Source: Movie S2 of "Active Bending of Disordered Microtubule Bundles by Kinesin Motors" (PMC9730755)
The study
The authors assemble active networks in vitro, without cells, from Taxol-stabilised porcine brain microtubules, bundled by the crowding agent PEG, and kinesin-1 (K401) motors joined into clusters by streptavidin, with ATP supplied. They examine the dynamics of whole bundles and of single motor clusters.

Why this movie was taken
It belongs to the motor-level part. Undiluted mixture was sealed between two PLL-g-PEG-coated coverslips; some bundles stick to the glass and others float. In these experiments the clusters carry fluorescent (Cy3) streptavidin so that they can be tracked; the tubulin mix includes HiLyte488-labelled tubulin. Analysis was limited to bundles without visible lateral motion. The movie is a single greyscale fluorescence panel; which channel is displayed is not stated. The blue mark in the first frame is probably the tracking overlay on the followed cluster. Imaging was at 1 frame per second; the printed clock runs from 00:00:00 to 00:05:00 (5 min, 301 frames). Scale bar 5 µm.

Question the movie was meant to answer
How does an individual kinesin cluster behave over time in relation to the microtubule bundle it is associated with?

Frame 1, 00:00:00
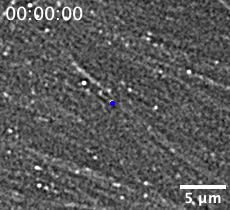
This is a stripped-down active network in which kinesin-1 clusters work on microtubule bundles without any cell. PEG pushes the Taxol-stabilised microtubules together by depletion, with no specific crosslinker, so neighbours can lie in either polarity. Each streptavidin can hold several K401 dimers, and K401, known from other work, steps toward the plus end in 8 nm steps per ATP. A cluster gripping one microtubule, or two parallel ones, should therefore simply walk. One bridging an antiparallel pair should slide the filaments apart and may itself stay nearly still as its heads pull in opposite directions. Following one cluster tests whether it walks, stalls, reverses, detaches or rides along with a moving filament.

At the start, compact puncta, probably Cy3-labelled clusters, are scattered among faint streaks that mostly share one oblique direction, as expected for aligned bundles. The streaks could be motors spread along the bundles or tubulin signal, since the channel is not stated. The marked cluster sits in line with a brighter streak several micrometres long, near its end, with other puncta close by, so it is plausibly bundle-bound. Differences in brightness among puncta may reflect motor aggregation or focal height. One frame cannot show which clusters are moving or the polarity of the bundle.

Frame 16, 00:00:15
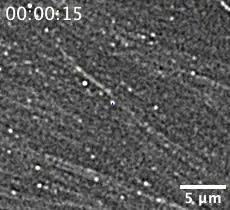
The followed cluster is in a stalled phase: over these 15 s it stays within a fraction of a micrometre, with no net run in either direction. A single unloaded kinesin-1 with ample ATP would walk at roughly 0.5-0.8 µm/s and typically let go after a run of about 1 µm (PMC4453223), so free stepping on one microtubule would have shown as a run or a loss within seconds. Its heads may be gripping antiparallel microtubules and cancelling one another, though an ATP-independent hold or attachment to the glass would look the same. The faint bundle now appears to continue past the cluster, so the earlier impression that it sits near the end was probably a matter of uneven brightness.

The network itself is not inactive. A punctum on a neighbouring bundle, level with the far end of the followed one, hardly moves for about 5 s and then creeps about 0.4 µm along its streak, while another on the lower bundles advances about 1.5 µm, near 0.1 µm/s. Such slow travel suits loaded clusters or clusters carried by sliding microtubules. Several other puncta stay fixed.

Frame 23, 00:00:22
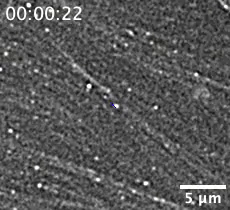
The stall breaks in one short step: the followed cluster barely moves until about 18 s, shifts roughly 0.4 µm along the bundle by 20 s, then pauses again. It probably did not walk this alone. The bright punctum alongside the nearby streak, and a dimmer one between them, shift by almost the same distance in the same direction over the same 2 s, while other puncta stay put, so stage drift is excluded. The simplest reading is that all three ride one microtubule, or a locked group of them, that other motors slid forward before resistance from neighbours halted it. Independent steps that happened to coincide are less likely. Firm attachment of the cluster to the glass is now unlikely.

On an upper bundle, a punctum hovers until about 20 s, then runs about 1.4 µm the opposite way in 2 s. That is near 0.7 µm/s, the pace of unloaded kinesin-1, so it is probably a cluster walking. Opposite motions along similarly aligned bundles fit mixed polarity.

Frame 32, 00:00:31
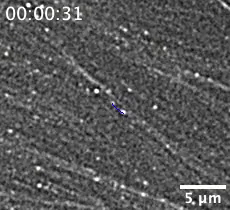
The followed cluster makes a second, larger move and stalls again. It creeps about 0.3 µm by 24 s, jumps nearly 0.6 µm in the next second, and from about 26 s stays put (the drawn track catches up only later). The bright punctum and the dim one between them again move about 1 µm in step, keeping their spacing over nearly 4 µm. This repeat strengthens the reading that all three ride one sliding filament or locked group. A punctum at the end of the nearby bright streak stays still as they pass, probably held on another filament.

The jump approaches unloaded kinesin-1 speed, so other motors probably pull the filament until opposing motors or friction between bundled filaments stop it.

On a lower bundle, two puncta travel 1.3-1.5 µm the opposite way, nearly together, so sliding may carry them too. Upper-bundle puncta also move that way, but at different times and over different distances, which suits separate walking or different filaments.

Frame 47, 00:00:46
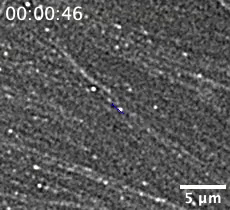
The followed cluster now reverses. It holds until about 36 s, apart from a brief forward-and-back shift of about 0.2 µm near 32 s, slips back roughly 0.4 µm along the bundle by 38-40 s, then stalls again, undoing about a quarter of its earlier advance. The bright punctum makes the same backward step at the same time, and the dim one between them ends up shifted by a similar distance, while nearby puncta stay fixed. This further supports all three riding one filament or locked group. The filament's drive has evidently switched: opposing motors probably gained the upper hand, although elastic recoil after a strained link let go would look similar.

On an upper bundle, a punctum appears to run about 3 µm in 7 s, opposite to this slip, then drifts back about 0.6 µm. The run suits a walking cluster, and the slow return suits carriage or drag. On a lower bundle, two puncta travel more than 1 µm nearly together from about 31 to 41 s, while a third starts only after 36 s, so that bundle's filaments probably do not slide as one block.

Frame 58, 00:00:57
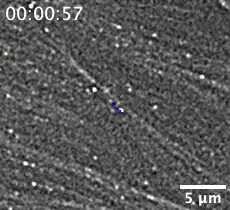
The followed cluster is back in a near-stall. It slips back 0.1-0.2 µm by 50 s, goes forward 0.3-0.4 µm by about 53 s, then holds. These small steps are real filament motion rather than tracking error, because the bright punctum makes the same back-and-forth while a nearby fixed punctum does not move, so a shared filament still fits best. Such wavering suits opposing motors in near balance, though elastic slack in the bundle could produce it too.

Elsewhere motion stays intermittent and goes both ways. On a lower bundle, two puncta about 0.75 µm apart pause from about 48 to 55 s, then jump roughly 0.7 µm together within 2 s, as if carried by one filament. A neighbour moves about 0.5 µm the same way earlier, between 50 and 53 s. Farther along these bundles, a punctum appears to travel more than 1 µm in the opposite direction, mostly between 50 and 55 s. These different timings and directions favour many independently driven filaments of mixed polarity over whole bundles drifting.

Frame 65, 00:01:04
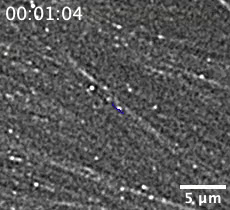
The followed cluster slips back again. It holds until 58 s, moves about 0.3 µm in the next second, then stalls, so roughly 40% of its earlier advance has now been undone. The bright punctum takes the same step in the same second while nearby puncta stay fixed, again fitting one shared filament or locked group. A second backward step from a near-stall suits opposing motors gaining ground by jerks. Elastic recoil remains possible, though it would have to be released in stages.

On an upper bundle, a punctum holds until about 60 s, then runs about 2.2 µm in 4 s in the opposite direction. This steady 0.5-0.6 µm/s, past a bright punctum that stays fixed on an adjacent bundle, suits a cluster walking under little load, although carriage by a fast filament would look alike. The close pair on a lower bundle travels about 1.4 µm between 58 and 62 s with its spacing kept, then nearly stops, as expected for cargo on one sliding microtubule. A punctum on a neighbouring streak shifts about 0.25 µm the other way.

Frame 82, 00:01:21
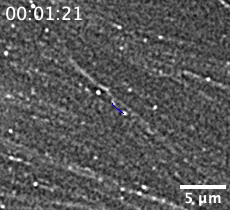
The filament carrying the followed cluster swings forward again, regaining the ground lost. The cluster creeps about 0.3 µm by 70 s, gives back 0.2-0.3 µm by 75 s, holds, then jumps roughly 0.6-0.7 µm between 78 and 81 s. It ends near its earlier farthest point. The bright punctum repeats each phase, and the dim one shifts forward too, while neighbours stay fixed. Recoil after a broken link could explain a backward slip but not this renewed advance by itself, so alternating dominance of opposing motors now looks more likely, perhaps with elastic links storing strain.

The upper-bundle punctum that ran until about 64 s reverses twice: it backs up about 1.3 µm by 70 s, opposite to the followed cluster's advance, then resumes its first direction and travels some 3.5 µm at about 0.3 µm/s until it leaves the field near 81 s. Kinesin-1 cannot simply walk backward, so this cluster probably switched to an antiparallel microtubule for the backward leg or was carried. On a lower bundle, a punctum creeps about 1.25 µm the opposite way to the followed cluster, past fixed neighbours.

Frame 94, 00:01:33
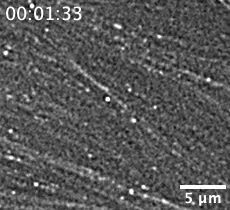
The filament carrying the followed cluster makes its widest swing yet. The cluster holds until about 83 s, slips back roughly 0.8 µm by 87 s, then reverses and advances about 2 µm by 91 s before nearly stalling. The bright punctum repeats every phase, keeping its 3.6 µm distance while neighbours stay fixed, which is strong evidence for shared carriage. Both end about 1.2 µm beyond their previous farthest point, so elastic return to a rest position cannot explain the whole advance. Opposing motor teams probably alternate, and at 0.5-0.7 µm/s the forward team meets little resistance. The overlay vanishes by 91 s, but the cluster remains visible and in line with the bundle, so this is no sign of detachment.

On a lower bundle, two puncta appear to converge between 87 and 93 s into one brighter spot, beside a fixed neighbour. Opposite motion within one bundle would suit antiparallel filaments, but their identities are uncertain. Another punctum creeps about 0.6 µm opposite to the followed cluster's net advance.

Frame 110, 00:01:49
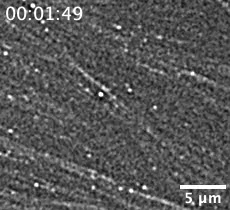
The tagged pair has come apart. The followed cluster, still fully bright at 93 s, vanishes in a single second at 94 s and does not return, while its bright companion stays in place. The cluster probably detached, or left the focal plane. Bleaching is possible, though a bright multi-dye cluster would more likely fade in stages. The dim punctum that lay between them stays about 2.1 µm from the companion, so the carrier itself has not obviously been lost, and the pair still reports its motion. The companion holds until 99 s, advances about 0.4 µm by 101 s, stalls until 107 s, then slips back about 1.3 µm by 109 s past fixed neighbours. That reversal, near 0.65 µm/s, is as fast as unloaded kinesin-1, so the newly dominant motors probably met little resistance.

On a lower bundle, the apparently merged spot resolves into a stationary punctum and one creeping about 1.2 µm, so it was overlap rather than fusion. Another probably travels 3.3 µm the same way in bursts. An upper-bundle punctum holds until about 103 s, then moves nearly 2 µm, starting before the companion's slip, which suits independent driving.

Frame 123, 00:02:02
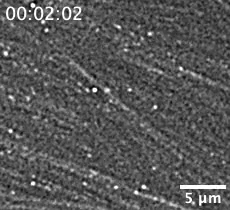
The companion is still carried by a moving filament, so losing the followed cluster did not end the carriage. The companion holds until 111 s, shifts about 0.8 µm along the streak by 113 s, probably continuing its earlier slip, then stalls within about 0.15 µm. The dim partner about 2.1 µm away makes the same shift in those 2 s and keeps its spacing, while neighbours stay fixed. The burst and arrest again suit opposing motor teams falling back into near balance.

On an upper bundle, a punctum travels about 1.3 µm by 113 s, then stays halted, as if stalled by opposing motors or a blocked filament. Two puncta on well-separated bundles both wait until about 116 s, then move about 1.1 µm the same way in similar bursts. This may be coincidence, but hidden mechanical coupling cannot be excluded. On a lower bundle, two puncta converge, overlap near 116-118 s and separate. Passing on antiparallel filaments would explain this, though both reversing would look similar.

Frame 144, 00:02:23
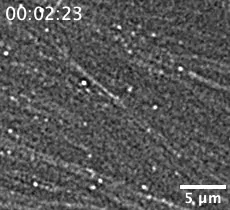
The companion's filament still alternates between holding and sliding. The companion holds until 127 s, slides about 1.6 µm by 130 s, then wavers within about 0.3 µm to 143 s. The dim partner trails it at about 2.1 µm throughout, while other neighbours stay fixed and the companion passes one of them. Two clusters keeping their spacing through hold, slide and stall strengthens the case for carriage on one filament or locked group. The slide averages about 0.5 µm/s and reaches about 0.7 µm/s in its last second, the pace of unloaded kinesin-1, so the winning motors probably meet little opposition until the filament abruptly stops.

On the lower bundles, one punctum moves about 1.3 µm by 126 s, then creeps to a near-stop. A second goes about 0.5 µm the same way, then reverses at about 0.1 µm/s until 140 s, ending about 1 µm from the first. A third moves about 1.5 µm opposite to the first, slowing after 129 s. Such simultaneous opposite motion suits antiparallel filaments, each driven and braked locally.

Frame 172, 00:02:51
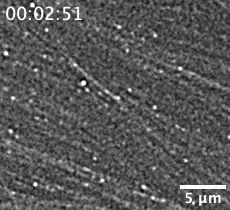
The companion's filament is now in an almost balanced contest, with no net travel. The companion shifts about 0.35 µm along the streak, leading its dim partner, by 147 s, holds until about 163 s, then returns by 167 s to nearly its starting point. The partner keeps its spacing, and a dim punctum close beside the companion stays fixed. A long hold between two small shifts suits opposing motors close to stalemate, but the complete return could equally be elastic relaxation of a strained bundle.

Nearby filaments are less balanced. From about 158 s a spot on the bright streak beside the companion moves roughly 2 µm away from the streak's far end, while from about 163 s a close pair of dim spots farther along the bundle advances about 1.5 µm the opposite way, as antiparallel sliding or walking would give.

On the lower bundles, one punctum runs about 1.5 µm by 152 s, mostly in the last 4 s, then holds for about 9 s and creeps back a few tenths. A neighbour goes the opposite way, about 0.6 µm by 157 s, then creeps back. Their opposed runs and reversals again suit loaded antiparallel filaments, since a kinesin-1 cluster cannot walk backward on one microtubule.

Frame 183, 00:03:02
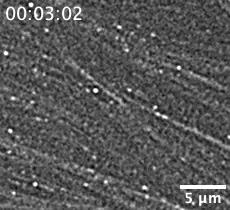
The companion's filament breaks out of its stalemate. The companion holds until 176 s, moves about 0.9 µm by 178 s and 0.6 µm more by 180 s, then nearly stops. It passes the dim fixed punctum beside it, while the dim partner keeps its spacing of about 2.1 µm. A burst near 0.5 µm/s then 0.3 µm/s suits one motor team briefly winning, then meeting opposing motors or friction.

Farther along the bundle, a streak many micrometres long becomes visible behind the advancing pair of spots, probably filaments sliding in and settling into focus. These spots, near the streak's bright end, travel about 1.9 µm toward the companion by 181 s, near 0.2 µm/s, then nearly stop just short of a bright punctum that has not moved since the start. While the companion advances, the two move toward each other, as antiparallel filaments would if pulled by shared or separate motors. Spots on the older streak stay in place meanwhile, except for one that continues about 1 µm opposite to the tip.

On the lower bundles, one punctum steps about 0.45 µm by 175 s and stops, while another moves about 1 µm the opposite way, then partly returns.

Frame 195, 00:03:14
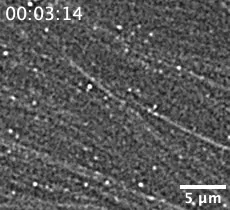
The companion's filament reverses again. The companion holds until 190 s, then backs up about 0.75 µm by 194 s, undoing roughly half of its last advance and returning level with the dim fixed punctum. The dim partner makes the same shift, still about 2.1 µm away. At roughly 0.2 µm/s, the motors driving this reversal probably work under load, or strained links are relaxing.

The bright end of the long streak creeps only about 0.2 µm by 184 s and holds until 190 s. It then advances nearly 1 µm the same way as the companion over the same 4 s, drawing level with the long-fixed bright punctum. Because the two earlier moved in opposition, a permanently shared filament is unlikely; transient crosslinking by motors could couple them, as could coincidence. A spot on the older streak moves about 1 µm the opposite way, mostly after 191 s.

On the lower bundles, two nearby puncta move 0.4-0.6 µm in opposite directions, then both nearly stop by 188-190 s, as expected for antiparallel filaments that slide and then jam.

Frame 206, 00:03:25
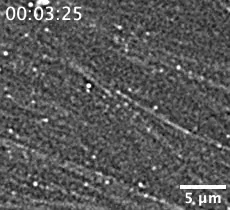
The filament marked by the long streak now slides persistently. Its bright end advances about 3.9 µm toward the companion in 11 s, with two spots near the tip keeping similar spacing. They pass puncta that stay nearly fixed. A spot on the older streak beside it travels probably about 2 µm the opposite way over the same seconds. At a nearly steady 0.35 µm/s, the advance suits kinesin clusters pushing against antiparallel neighbours, so opposing motors have little say. Taxol-stabilised microtubules are not expected to grow this way. Sliding by kinesin drives filaments minus end first, so the leading tip is probably a minus end.

The companion slips only about 0.2 µm by 198 s, then holds, with its dim partner still about 2.1 µm away. Its filament is back in near balance while the streak travels on, which weakens the suggestion that motors coupled the two.

On lower bundles, one punctum creeps about 0.7 µm the streak's way and stops by 202 s; another, higher up, moves about 1 µm the opposite way, mainly at 200-203 s. Such locally driven, separately timed motion again fits mixed polarity.

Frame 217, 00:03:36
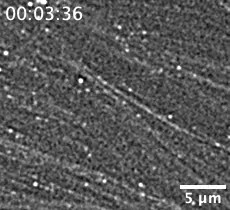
The long-streak filament keeps sliding minus end first, if the polarity inferred earlier is right, but it slows. Its tip advances about 2.6 µm in 11 s, near 0.24 µm/s and without a clear halt. A spot on the older streak beside it shifts about 1 µm the opposite way. This is how motor clusters bridging antiparallel microtubules would slide them apart, although each could instead be driven by other neighbours.

The bright punctum alongside is mobilised. It had stayed immobile for more than three minutes until the streak's tip spots passed it; it now creeps about 0.5 µm opposite to the tip by 209 s, holds until 212 s, then jumps about 1 µm in 2 s. Walking toward the streak's plus end would explain this direction if the arriving filament offered it a new track, as would carriage by an oppositely moving filament. The order of events suggests that link but does not prove it.

The companion holds until 210 s, moves about 1.3 µm the same way as the tip by 214 s, then slips back 0.3 µm. The dim partner keeps its spacing, while the punctum beside them stays fixed. The companion's hold while the streak advances favours separate, intermittently coupled filaments, and its burst and slip again suit competing motor teams.

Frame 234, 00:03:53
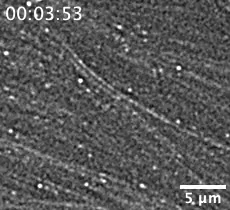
The long-streak filament keeps sliding the same way, but its drive becomes uneven. The paired spots near its tip travel about 3 µm with similar spacing, fast at 222-224 s (near 0.5 µm/s), almost halting at 227-230 s before going on. Its leading part now departs from the straight line it followed before and takes a curve. Fainter lines already curved this way in the first minutes, so the filament is probably being guided along curved neighbours, although uneven motor forces could add some bending.

The companion moves about 0.65 µm with the tip by 220-222 s, holds until 228 s, then backs up nearly the same distance by 231-233 s past a fixed neighbour. The bright punctum alongside the streak creeps about 1 µm opposite to the tip, stopping at 227-230 s. Three changes within a few seconds hint at shared load, but the companion reverses while the tip still advances, so any coupling is loose.

On a lower bundle, a punctum holds until about 230 s, then moves 0.4-0.5 µm opposite to the tip, consistent with a locally stalled motor team gaining the upper hand.

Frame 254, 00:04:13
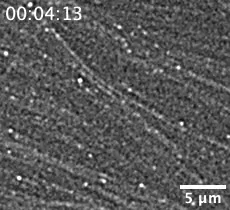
The long-streak filament keeps sliding the same way, but now in stages. Its paired front spots keep their spacing while advancing about 3.7 µm: roughly 0.5 µm by 236 s, 1.2 µm more by 240 s, almost nothing until 243-245 s, then renewed travel at about 0.3 µm/s near the end. Bright neighbours stay fixed, so the filament is moving, probably driven by a motor team that repeatedly meets opposition or friction without losing direction. Its body follows nearly the same curve throughout, which further favours guidance by curved neighbours.

The companion, by contrast, holds within about 0.1 µm for the whole 20 s, with its dim partner still 2.1 µm away, so its filament is in stalemate or locked while the long one slides nearby. The bright punctum alongside the streak holds until about 246-250 s, then creeps 0.4-0.5 µm opposite to the tip, as expected for walking toward the streak's plus end or for antiparallel carriage.

On a lower bundle, a bright punctum waits until about 236 s, then travels about 2.4 µm the tip's way, slowing after 246 s. It is moving fast while the long filament stalls, so the two are probably driven locally rather than by a shared flow.

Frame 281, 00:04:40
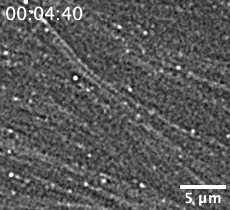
The long-streak filament keeps sliding the same way but is losing drive. Its rear front spot advances about 0.7 µm by 262 s, jumps 0.9 µm by 266 s, then slows to about 0.07 µm/s and has nearly stopped by 276-280 s. A second line now follows the same curve beside it, supporting guidance by a curved neighbour. Opposing motors or friction could be braking it. Farther back, other spots still travel several micrometres the tip's way, so sliding along this bundle has not ceased.

The bright punctum alongside runs opposite to the tip, about 2.1 µm by 258 s and 0.4 µm by 262 s, pauses, then returns about 1 µm. The outward run, near 0.4 µm/s, suits walking or antiparallel carriage; the slow return suits carriage or a switch of track.

The companion goes about 0.5 µm the tip's way by 256 s, fully back by 262 s, then the tip's way again by 271 s and holds, while its neighbour stays fixed, as expected for closely matched motor teams. On a lower bundle, a punctum travels 1.3 µm the tip's way, halts from 266 to 271 s, then slips back 0.4 µm. These different timings again favour local driving.

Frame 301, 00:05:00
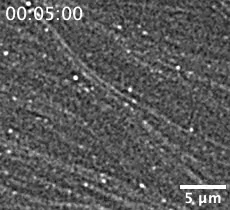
The central bundle ends the movie still active. The companion holds until 285 s, moves about 0.85 µm opposite to the long filament's earlier advance by 291 s, holds, then returns to its start between 295 and 299 s, its dim partner still about 2.1 µm away. The bright punctum farther along goes the other way, about 1.2 µm until 287 s, holds, and after 294 s retreats about 1 µm. A punctum between them stays fixed, so these are local motions. Opposed excursions suit clusters carried by antiparallel microtubules with alternating motor dominance, though the shared return after 294-295 s could include elastic recoil. Beside the fixed punctum, a spot slides about 1.3 µm the tip's way and by 287 s meets another that has slowed; a single brighter spot then stays put, so that filament has probably jammed or the clusters overlap. The long filament's front can no longer be followed, so whether it has stalled is unknown.

On a lower bundle, a bright punctum pauses, then runs about 0.9 µm the tip's way from 285 to 291 s and passes out of the field, so its disappearance is not detachment.

Overall, clusters here mostly stall, slide and reverse, as expected for motors linking mixed-polarity filaments, rather than walking steadily. The originally followed cluster, however, was lost after 93 s, so its later behaviour remains unknown.

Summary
Kinesin-1 clusters can walk on one microtubule or, by gripping two antiparallel ones, slide them apart. PEG bundles microtubules without selecting polarity, so motors can pull a filament in both directions. The followed cluster stalled until about 18 s, advanced in bursts to 25 s, slipped back at 36-38 and 58-59 s, and recovered by 81 s. It then swung back and advanced about 2 µm by 91 s, and vanished abruptly at 94 s. A bright companion 3.7 µm away repeated these moves second by second, so one sliding filament or locked group probably carried both. The companion kept alternating holds, slides of up to about 0.7 µm/s and reversals, ending about 1 µm behind its starting point, with a dim partner 2.1 µm away throughout. From about 163 s a long filament slid in, paused at 181-190 s, then moved on in one direction, at about 0.35 µm/s by 194-205 s and later in stages, slowing near 276-280 s. Other bundles moved both ways at different times. Motion thus continued for 5 min, although much of it cancelled.

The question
The movie answers this partly. While visible, the followed cluster stayed in line with its bundle and moved along it in both directions: holds of several seconds to about 20 s, separated by short bursts and reversals (0-93 s, clearest at 18-25, 36-38 and 75-91 s). It did not walk steadily. The companion's matching steps, past fixed neighbours, favour carriage by a sliding microtubule over independent walking. The movie does not show filament polarity, which motors pulled, or whether the cluster itself crosslinked filaments. Its sudden loss at 94 s could be detachment, defocus or, less likely, bleaching, so binding lifetime is unknown. One tracked cluster cannot establish typical behaviour; in the study's two sister movies one tracked cluster crept one way and another went out several micrometres and partly returned.

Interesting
1. Clusters micrometres apart moved in step: the followed cluster, the companion and the dim partner to 93 s, then the last two to the end. They may report one filament's motion rather than their own stepping. I am fairly confident. Two-colour imaging with sparse, polarity-marked microtubules would test it.

2. The long filament kept its direction while the companion nearby reversed. It may lie among mostly antiparallel neighbours, so motors agree, while the companion's filament has mixed neighbours. The persistence is clear; the polarity explanation is a guess. Polarity-marked filaments, or bundles of controlled polarity, would test it.

3. Being fixed was not always permanent. A bright punctum stayed still until about 195 s, when the long filament's tip passed it, then made runs of 1-3 µm; several moving puncta on upper and lower bundles instead halted and stayed put to the end. They may have gained or lost a usable track, or been released or jammed by neighbours. The changes are clear; the cause, and any braking role of fixed clusters, is speculative. Depletion itself could also brake: in kinesin-14 bundles stronger attraction suppresses bidirectional sliding (PMC11268426). Varying PEG and ATP, adding rigor kinesin, and measuring stalls near fixed puncta would help separate these.

